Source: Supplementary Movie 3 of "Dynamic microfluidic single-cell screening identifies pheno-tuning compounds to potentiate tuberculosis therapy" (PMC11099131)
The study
The authors use microfluidics and time-lapse microscopy to follow single mycobacteria as their surroundings change, looking at cell-to-cell differences in the DNA damage response and at how bacteria respond to drugs and test compounds.

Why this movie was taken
It shows isoniazid (INH, a cell-wall-targeting anti-tubercular drug) given alone, for comparison with a combination treatment filmed separately. Mycobacterium tuberculosis carrying a RecA-mCherry reporter (DNA damage response) and constitutive cytosolic GFP is held in a microfluidic device at 37 °C. Bacteria first receive 7H9 growth medium, then INH (0.2 µg/mL, 8 times the minimum inhibitory concentration) for 2 days, then drug-free medium. In the matching figure, phase contrast is blue, GFP is red and RecA-mCherry is cyan; the movie appears to use the same colours. The last frame is labelled DRAQ7, a dye that marks permeabilized bacilli, apparently shown in yellow. One field is shown, one image every 3 h, with time printed in hours. Scale bar 5 µm.

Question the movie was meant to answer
How do individual bacilli in a microcolony grow, express the RecA reporter and fare before, during and after INH exposure?

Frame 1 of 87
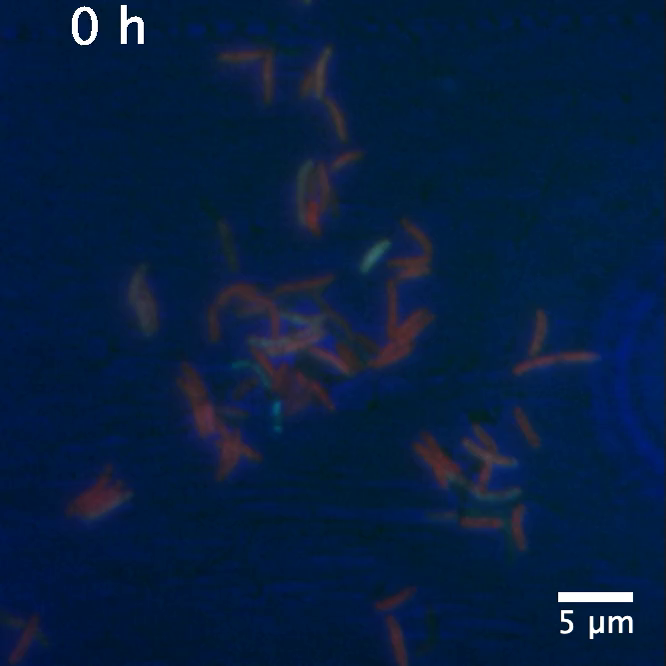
These are *Mycobacterium tuberculosis* bacilli, slow-growing rods that elongate from their poles and typically divide about once a day in rich medium. Their envelope depends on long mycolic acids. INH is a prodrug: the bacterial catalase-peroxidase KatG activates it, and the resulting INH-NAD adduct blocks InhA, starving the wall of mycolates. KatG chemistry can also generate radicals, so DNA damage is a plausible side effect. RecA binds single-stranded DNA and drives repair and the SOS response, so RecA-mCherry reports how strongly each cell is responding to damage, while constitutive GFP marks intact, protein-producing cytosol. The experiment asks whether a cell's RecA state and growth relate to its fate under INH and after washout.

At 0 h, before drug, the bacilli lie as single rods and small loose clusters. Several pairs meet end to end at a sharp angle, as expected when mycobacterial sisters snap apart at division, though one frame cannot prove recent division. Most cells are GFP-dominated with little RecA-mCherry, but the population is already uneven: one short, isolated rod is strong in both reporters, several clustered cells are intermediate, and two thin bacilli show RecA-mCherry with almost no GFP. Those two may be damaged cells that have lost cytosol. Some damage response therefore precedes INH, probably from spontaneous or handling-related lesions.

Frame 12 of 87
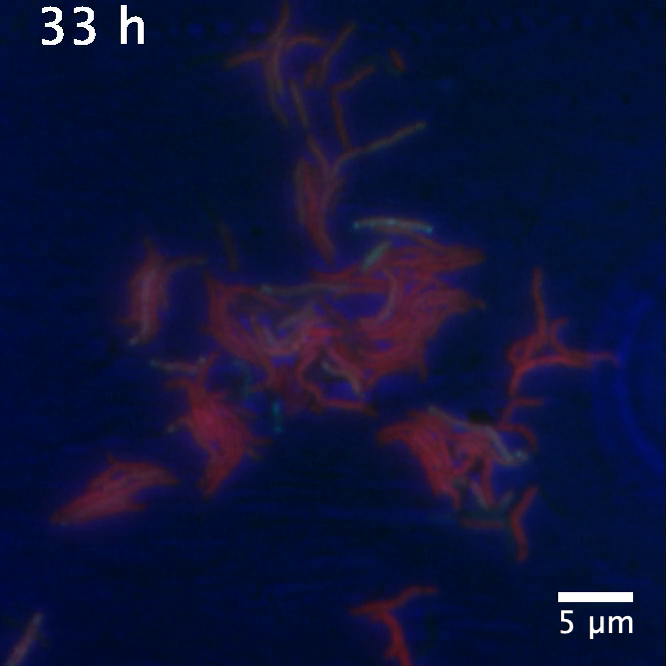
The bacilli are growing and dividing, with no sign yet of wall damage; with no drug label shown, this is probably still the 7H9 phase. Rods lengthen, and the loose clusters fill in as tight bundles of side-by-side cells, probably because sisters stay stuck together by their waxy envelopes.

The damage response comes in pulses. RecA-mCherry rises in one of the angled cells at the top by 6 h and then subsides. In the small cluster below, a bright focus appears near a cell tip at 12 h, gives way to diffuse signal by 18–21 h, and has faded by 33 h as that lineage keeps extending. These lesions were therefore probably repaired. At 33 h a long rod above the central colony has foci at both ends, either RecA assemblies on damaged DNA or polar aggregates of the fusion.

The short rod strong in both reporters has not grown, so it seems intact but arrested. The two GFP-poor bacilli are also static, which fits death before the movie began.

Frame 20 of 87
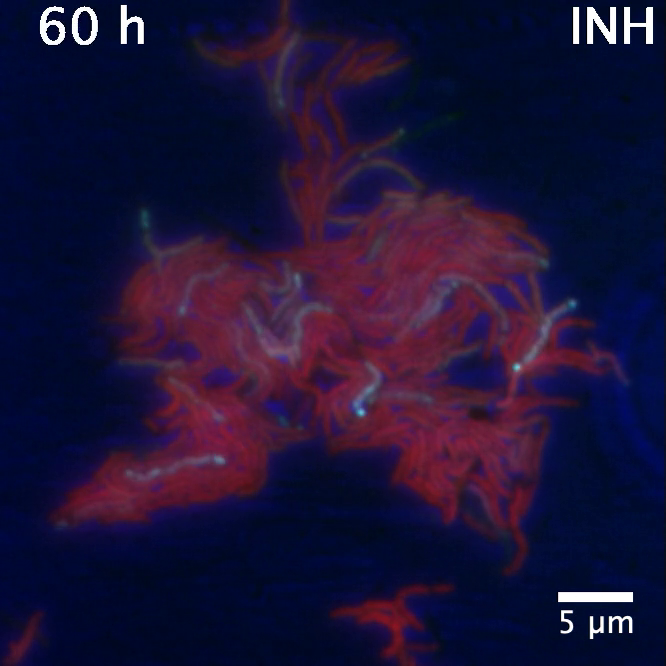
The bacilli keep growing through the 7H9 phase and into the first hours of INH, which is labelled from 54 h. Separate clusters expand into one another and fuse into a packed microcolony, whose crowded rods bend and swirl. Continued growth this early is expected: INH must first be activated, and existing mycolates probably sustain the wall for a while.

The RecA response remains sporadic. The long rod with terminal foci lengthens and apparently divides by 45 h, then its signal dims by 57–60 h, which favours resolved damage over stable aggregates. Other cells now brighten, including a bent rod at the lower edge of the central colony with an intense tip focus, and one inside the lower-left lobe. The latter was already rising at 51 h, and arched cells in the right lobe and around the centre carried strong signal by 48–51 h, so INH cannot explain every pulse; most neighbours stay RecA-low.

One rod projecting from the upper cluster abruptly loses most of its GFP by 48 h, consistent with lysis before drug.

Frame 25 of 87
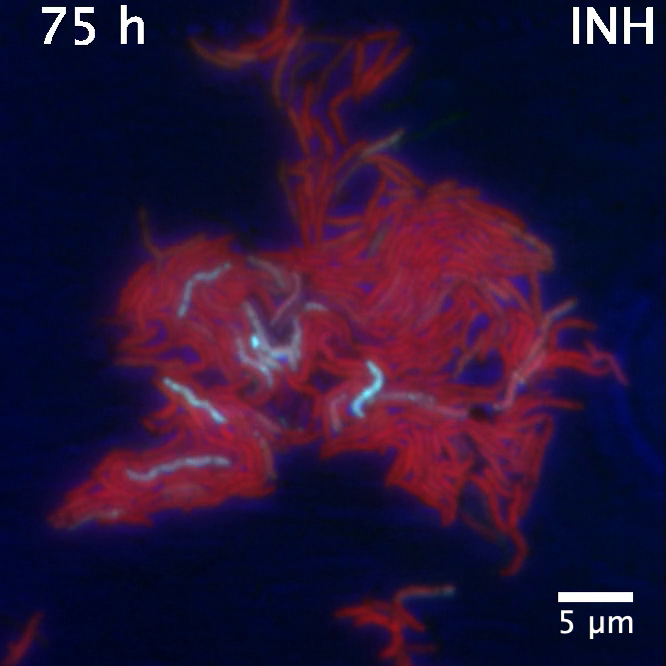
INH has now nearly halted the microcolony's expansion: its outline barely advances over 15 h, and individual rods hold their lengths and positions. Inhibited mycolate synthesis is the likely cause, since poles cannot extend without new envelope. The bacilli keep their GFP, so most are arrested but not lysed, and GFP even strengthens, perhaps because synthesis continues without dilution by growth, though focus or display scaling could contribute.

The RecA response meanwhile polarizes. In the bent rod at the lower edge, the tip focus gives way to intense signal along the whole cell. A rod at the left junction and several around the central gap also brighten, which suggests sustained induction, perhaps from KatG-derived radicals or stalled replication. Most neighbours stay low, and the diffuse RecA signal in the upper-right lobe fades. A right-edge rod loses its terminal foci by 66 h and dims by 75 h. With so little growth to dilute RecA-mCherry, turnover or bleaching after the response shuts off probably explains that loss.

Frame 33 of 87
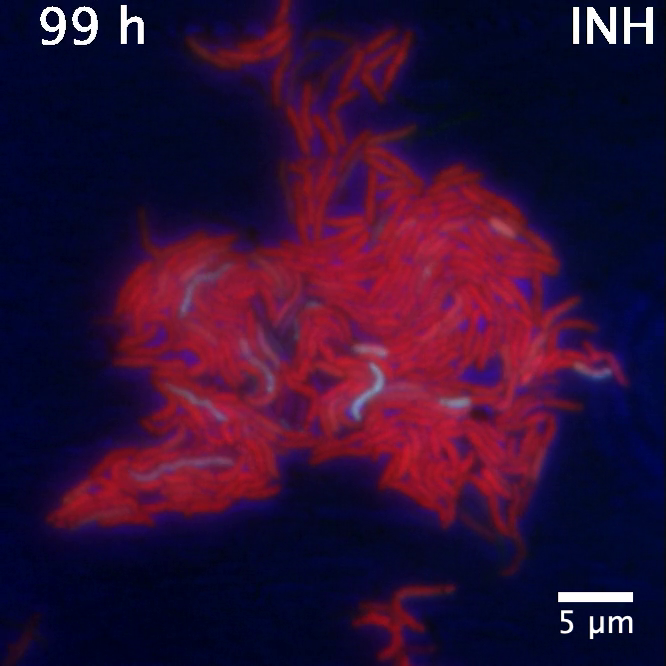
INH has nearly stopped net growth but apparently not division: the microcolony gains only about 4–5% in area over 24 h, mostly at the right shoulder, while long rods in the upper strand and right lobe resolve into shorter, more distinct units. Septation probably continues after elongation fails; in *M. smegmatis*, divisions are seen to continue under INH (PMC5589797), though sharper focus could exaggerate the effect here.

Death is patchy. The RecA-bright group around the central gap loses much of its signal by 84 h, leaving GFP-poor space there, so some cells probably lysed. The isolated rods in the lower-left corner and the curved rod at the lower right also lose much of their GFP by 99 h, but most bacilli retain it.

RecA induction moves to other cells. Short rods brighten at the right shoulder and beside the bent rod by 84 h, and just above it and faintly at the right edge by 96 h. The rod beside the bent one follows a focus at 78 h, with a sharp boundary from its paler neighbour that suggests a septum separates them. Older RecA-positive rods dim; even the bent rod, still the brightest of them, loses about a third of its signal.

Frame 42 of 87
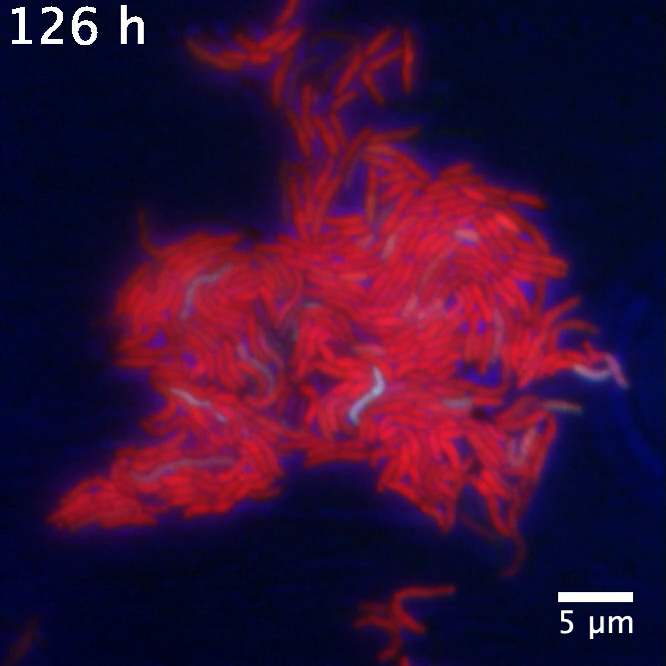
The bacilli do not resume growth as INH is withdrawn. The drug label is still on at 111 h and gone by 114 h, yet by 126 h the colony covers the same area. Many rods look plumper and brighter in GFP, so cytosolic protein is probably still made while the wall cannot extend; display or focus could add to the gain, but not every cell shares it, which favours a partly real rise. InhA function and mycolate synthesis must presumably recover before elongation can restart.

The RecA response does not end with the drug. Rods at the lower right and right edge were already brightening by 105–111 h; others, within the right lobe, become obvious at 114–126 h, perhaps as damaged chromosomes resume replication. Meanwhile the short rods above and beside the bent one dim but keep GFP, consistent with a resolved pulse. The bent rod stays intensely RecA-positive without clear lengthening, so high RecA there accompanies arrest rather than lysis.

Loss also continues. Some rods in the detached group below the colony dim between 111 and 117 h, as single rods inside it do, probably by leakage or lysis. GFP-poor cells around the central gap and in the lower-left corner show no recovery, as expected if dead.

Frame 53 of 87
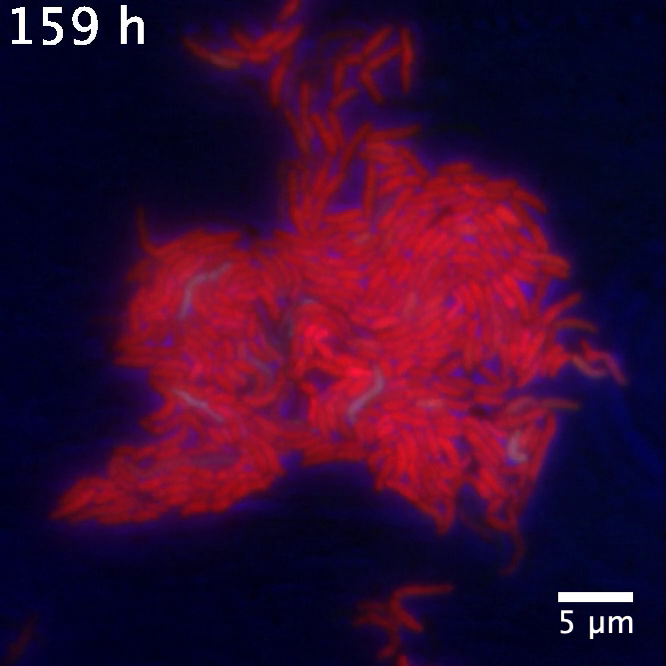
The bacilli remain arrested more than 40 h after INH washout: the outline, the gaps and even individual rods stay almost fixed, with no clear elongation. Most cells keep their GFP, so they are not visibly lysing, but that alone does not show they can regrow. INH-NAD binds InhA tightly, and wall precursors must be rebuilt, so a long post-drug lag is plausible; loss of viability without lysis is the alternative.

The RecA response is mostly winding down. The right-lobe rods fade by about 147 h, the right-edge rods and the long rod in the lower-left lobe also dim, and the bent rod loses more than half of its signal without growing. Dilution by growth therefore cannot explain the decline; RecA-mCherry turnover, bleaching or slow leakage could. One hooked cell at the lower right instead brightens through 147–159 h, so new induction still occurs, and two left-lobe rods stay positive.

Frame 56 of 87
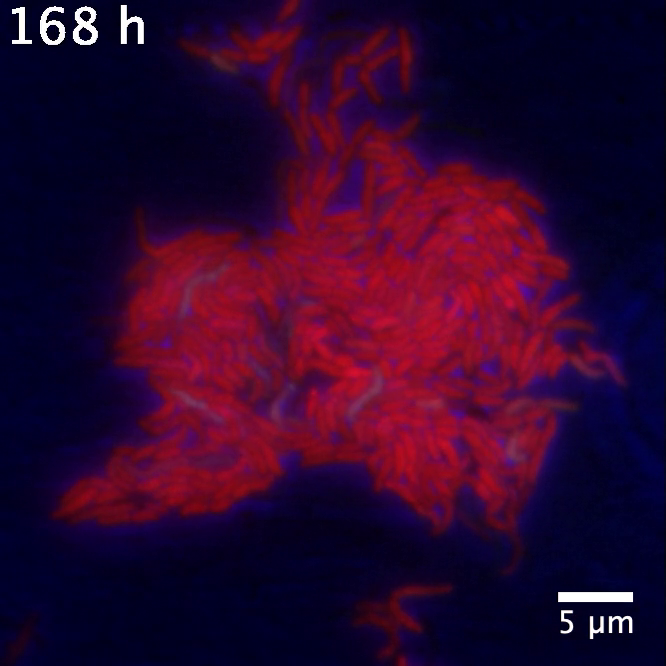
The bacilli are still arrested more than two days after washout, and the colony outline does not advance. New damage signals nevertheless keep arising in single cells. In the GFP-poor gap at the colony's centre, a rod becomes faintly RecA-mCherry-positive at 162 h, is brightest at 165 h with a focus near one end, and is dimmer by 168 h. It carries almost no GFP, so it may be a failing cell whose fusion protein aggregates and then leaks. A late response in a survivor is possible, as is a cell moving into focus. My earlier inference that the GFP-poor cells here were all dead is therefore less secure.

A rod in the upper strand also gains RecA signal from 162 h, while the hooked cell at the lower right fades without elongating, making its induction transient. GFP dims across the colony at once, but the phase-contrast background dims with it, so illumination or focus is the likelier cause than waning synthesis. Losses of single cells stand out against this: in the right lobe a small GFP-poor gap already open at 156–159 h is joined by others from 162 h, through local lysis or slight rearrangement.

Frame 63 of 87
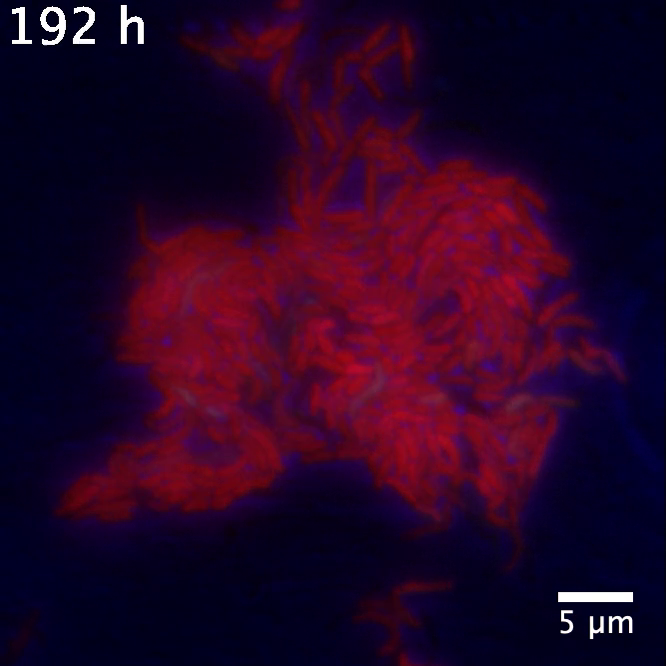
A first bacillus resumes growth about two and a half to three days after washout, while nearly all the others stay arrested. At the lower tip of the lower-right lobe, a curved rod sends out a thin process that is distinct by 177–180 h and about 2 µm long by 192 h. The rod was as GFP-bright as its neighbours at 159 h and dims by about a quarter while they do not, as expected if constitutive GFP is diluted by growth. A second GFP-dim end appears beside it at 189 h. This rod showed no marked RecA signal beforehand.

Losses meanwhile spread inside the microcolony. In the right lobe, a small GFP-poor gap present by about 183 h widens through 192 h. Another hollow deepens in the lower-left lobe, and rods bordering the central gap fade locally. Cells there have probably lysed or leaked cytosol through a weakened wall, although sliding or moving out of focus could contribute, especially in the blurred left lobe. The slower dimming of the whole field is probably optical.

The RecA response keeps subsiding. The central-gap rod that lit up at 165 h fades and never regains GFP, which favours a failing cell over a recovering survivor. The curved left-lobe rod, the hooked cell and the upper-strand rod dim too, and the bent rod weakens; loss of RecA signal here need not mean repair.

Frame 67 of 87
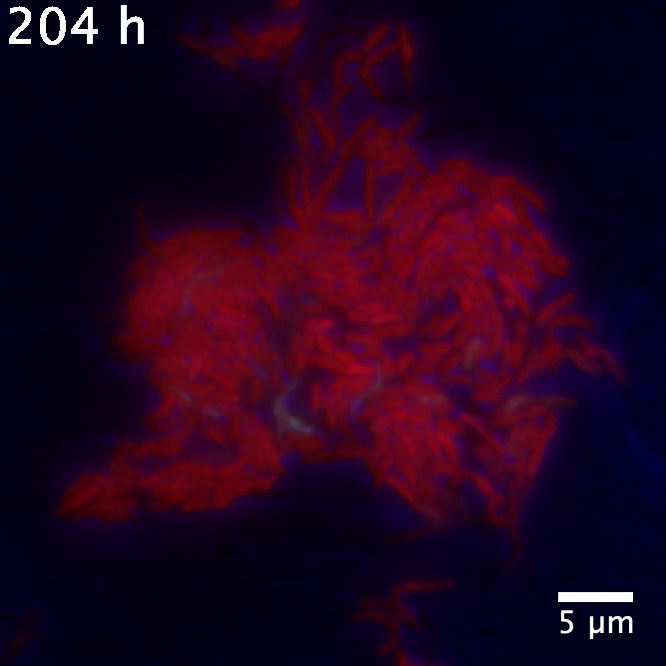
The one growth site keeps extending more than three and a half days after washout, beneath a colony that is otherwise arrested and losing cells. At the lower tip of the lower-right lobe, the thin GFP-dim process lengthens by about another micrometre between 192 and 204 h, and a second GFP-dim end beside it pushes into the space between two brighter rods. Steady advance in one direction, while the neighbouring bright rods hold still, means that this cell again makes wall.

In the right lobe, GFP-poor lanes widen between rods that largely keep their positions, and the hollow in the lower-left lobe opens further. A rod hanging below the upper-left strand loses its GFP by 198 h. Patchy lysis or leakage through a wall never properly rebuilt is the likely cause.

Some cells still raise RecA. At the junction between the left and central lobes, a curved, GFP-poor cell or angled pair becomes RecA-mCherry-positive at 198 h and brightens through 204 h, most strongly toward its lower end. A short right-lobe rod brightens more weakly. If this is new RecA-mCherry, these cells still make protein, so arrest is not uniform metabolic death; the curved cell's low GFP suggests damage accompanying failure, although movement into focus is possible. The bent rod keeps fading without growing.

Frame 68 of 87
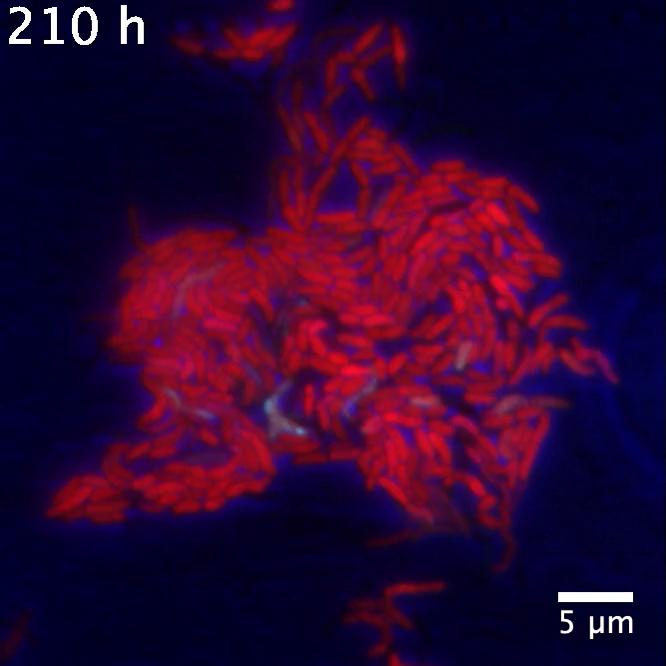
The growing cells extend a little further four days after washout, while the rest of the colony stays arrested with no new wave of death in these 6 h. A sharper view shows the growth clearly: a thin, GFP-dim process now reaches roughly 4 µm beyond the lower tip of the lower-right lobe, and a second thin rod and a faint sheet of cells lie between the brighter rods beside it. The process has advanced about 0.1 µm per hour since 177 h, which fits slow polar elongation.

Elsewhere GFP brightens and cell edges sharpen across the whole field at once, including in detached groups, while the packing stays the same. That points to refocusing or illumination rather than synchronized recovery, and shows that most rods still hold ample GFP. The GFP-poor gaps in the right lobe and around the centre persist in this view, supporting real local cell loss, though some may simply be spaces between cells.

RecA-mCherry stays confined to the same few cells. The GFP-poor pair or bent cell at the left–central junction now shows compact foci at its bend and lower tip, either repair assemblies on damaged DNA or aggregated fusion in a failing cell. The short right-lobe rod keeps some GFP alongside RecA, so it probably remains intact.

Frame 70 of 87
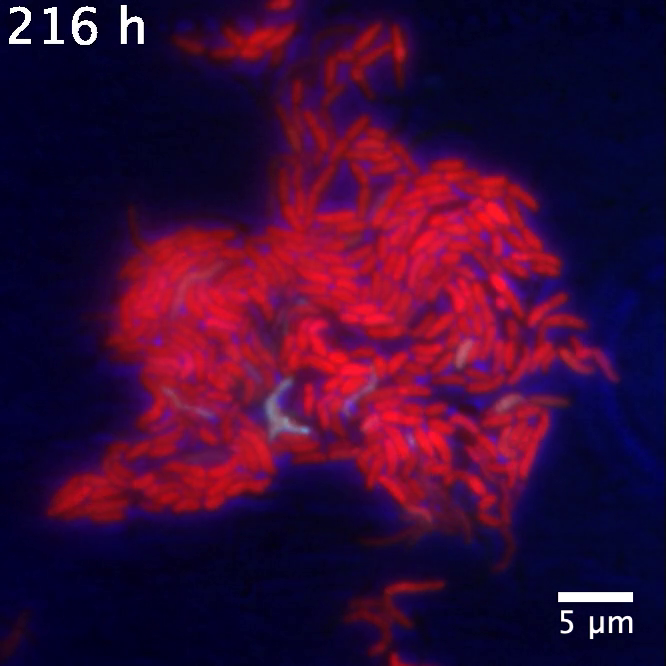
The regrowing cells below the lower-right lobe keep spreading: the GFP-dim process lengthens again, and the thin rods beside it fan out into a small sheet by 216 h. The rest of the colony remains arrested more than four days after washout.

A local event also breaks the stillness just above them. At the top of the lower-right lobe, a rod carrying both RecA-mCherry and GFP is still in place at 213 h. By 216 h it is gone and GFP-bright neighbours occupy its position, while a small RecA-positive spot appears deeper among the rods below. The rod may have lysed, letting its neighbours close in, or it may have been displaced or tipped on end and now be that spot. The nearby packing has shifted slightly, possibly pushed by the growing cells beneath, so this is not a clear death.

In the bent, GFP-poor cell or pair at the left–central junction, the compact foci weaken while diffuse RecA-mCherry persists. Disassembling repair complexes would fit better than stable aggregates, though slight defocus could also blur them. The short right-lobe rod keeps GFP as its RecA signal weakens modestly. GFP elsewhere rises without elongation, too uniformly to indicate recovery.

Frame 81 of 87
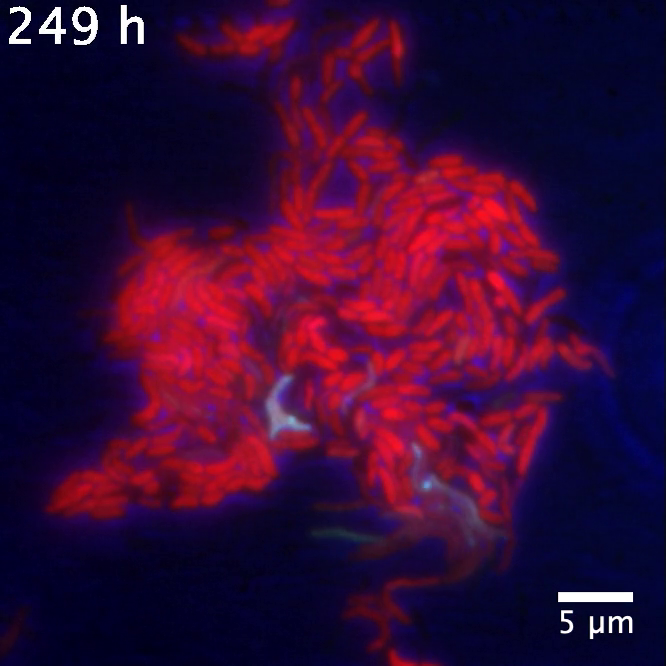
The regrowing group expands quickly while most of the colony stays arrested more than five days after INH washout. Below the lower-right lobe, the small fan of thin, GFP-dim rods seen at 216 h grows roughly fivefold in area by 246 h, becoming a curved bundle that reaches the detached group. Low GFP probably reflects dilution, since the first cell to grow dimmed as it lengthened.

A RecA response follows. From 222–228 h a strand along the bundle's inner edge and the long process on its other side both gain RecA-mCherry, peaking near 231 h with bright foci, including one at the process's tip. DNA damage may accompany regrowth, perhaps as replication restarts on damaged chromosomes. The two part company afterwards: the process loses most of its GFP, slows after about 234 h and is nearly stationary by 246 h, whereas the rods of the bundle keep growing. RecA induction in a regrowing cell can thus precede a second arrest, though one cell does not make a rule.

The RecA-positive bent cell at the left–central junction brightens until about 234 h, then fades without clear growth. Elsewhere losses continue: a RecA-positive rod at the right edge fades in both reporters by 228 h, and a new gap opens in the right lobe by 249 h, both probably through lysis or leakage.

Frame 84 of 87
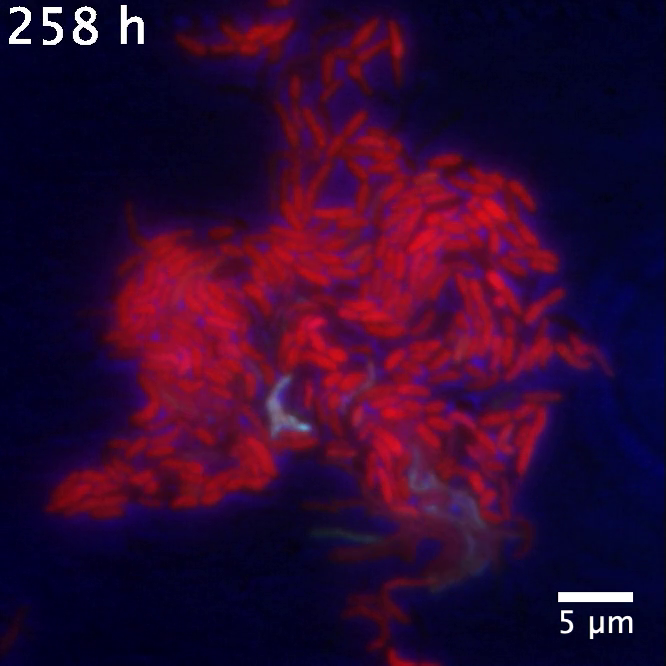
The few recovering bacilli keep growing while the arrested majority continues to lose members. Below the lower-right lobe, the regrowing bundle spreads further between 249 and 258 h: its lower margin pushes past the tip of the detached group, and two GFP-dim processes on the left lengthen. The RecA-positive process lying between those two does not advance. On the right, the curved rod that dimmed under INH is shoved outward by the expanding bundle, or is overlain by a new cell; the movie does not separate these. Growth confined to this bundle suggests that only a small subset restored wall synthesis. RecA-mCherry there remains, but its bright upper focus fades and a lower one seen at 252 h is gone by 258 h, leaving diffuse signal. These cells may be repairing damage and diluting RecA as they grow, although overlap and defocus could blur foci.

Lysis is abrupt where it strikes. In the upper left lobe, a rod still GFP-positive at 255 h is dark by 258 h while its neighbours stay put, and three other rods in the right lobe and centre darken in the same interval. A rod in the lower-left lobe goes between 249 and 255 h. The bent RecA-positive cell or pair keeps its outline, with compact foci along its lower arm, so it shows no sustained growth.

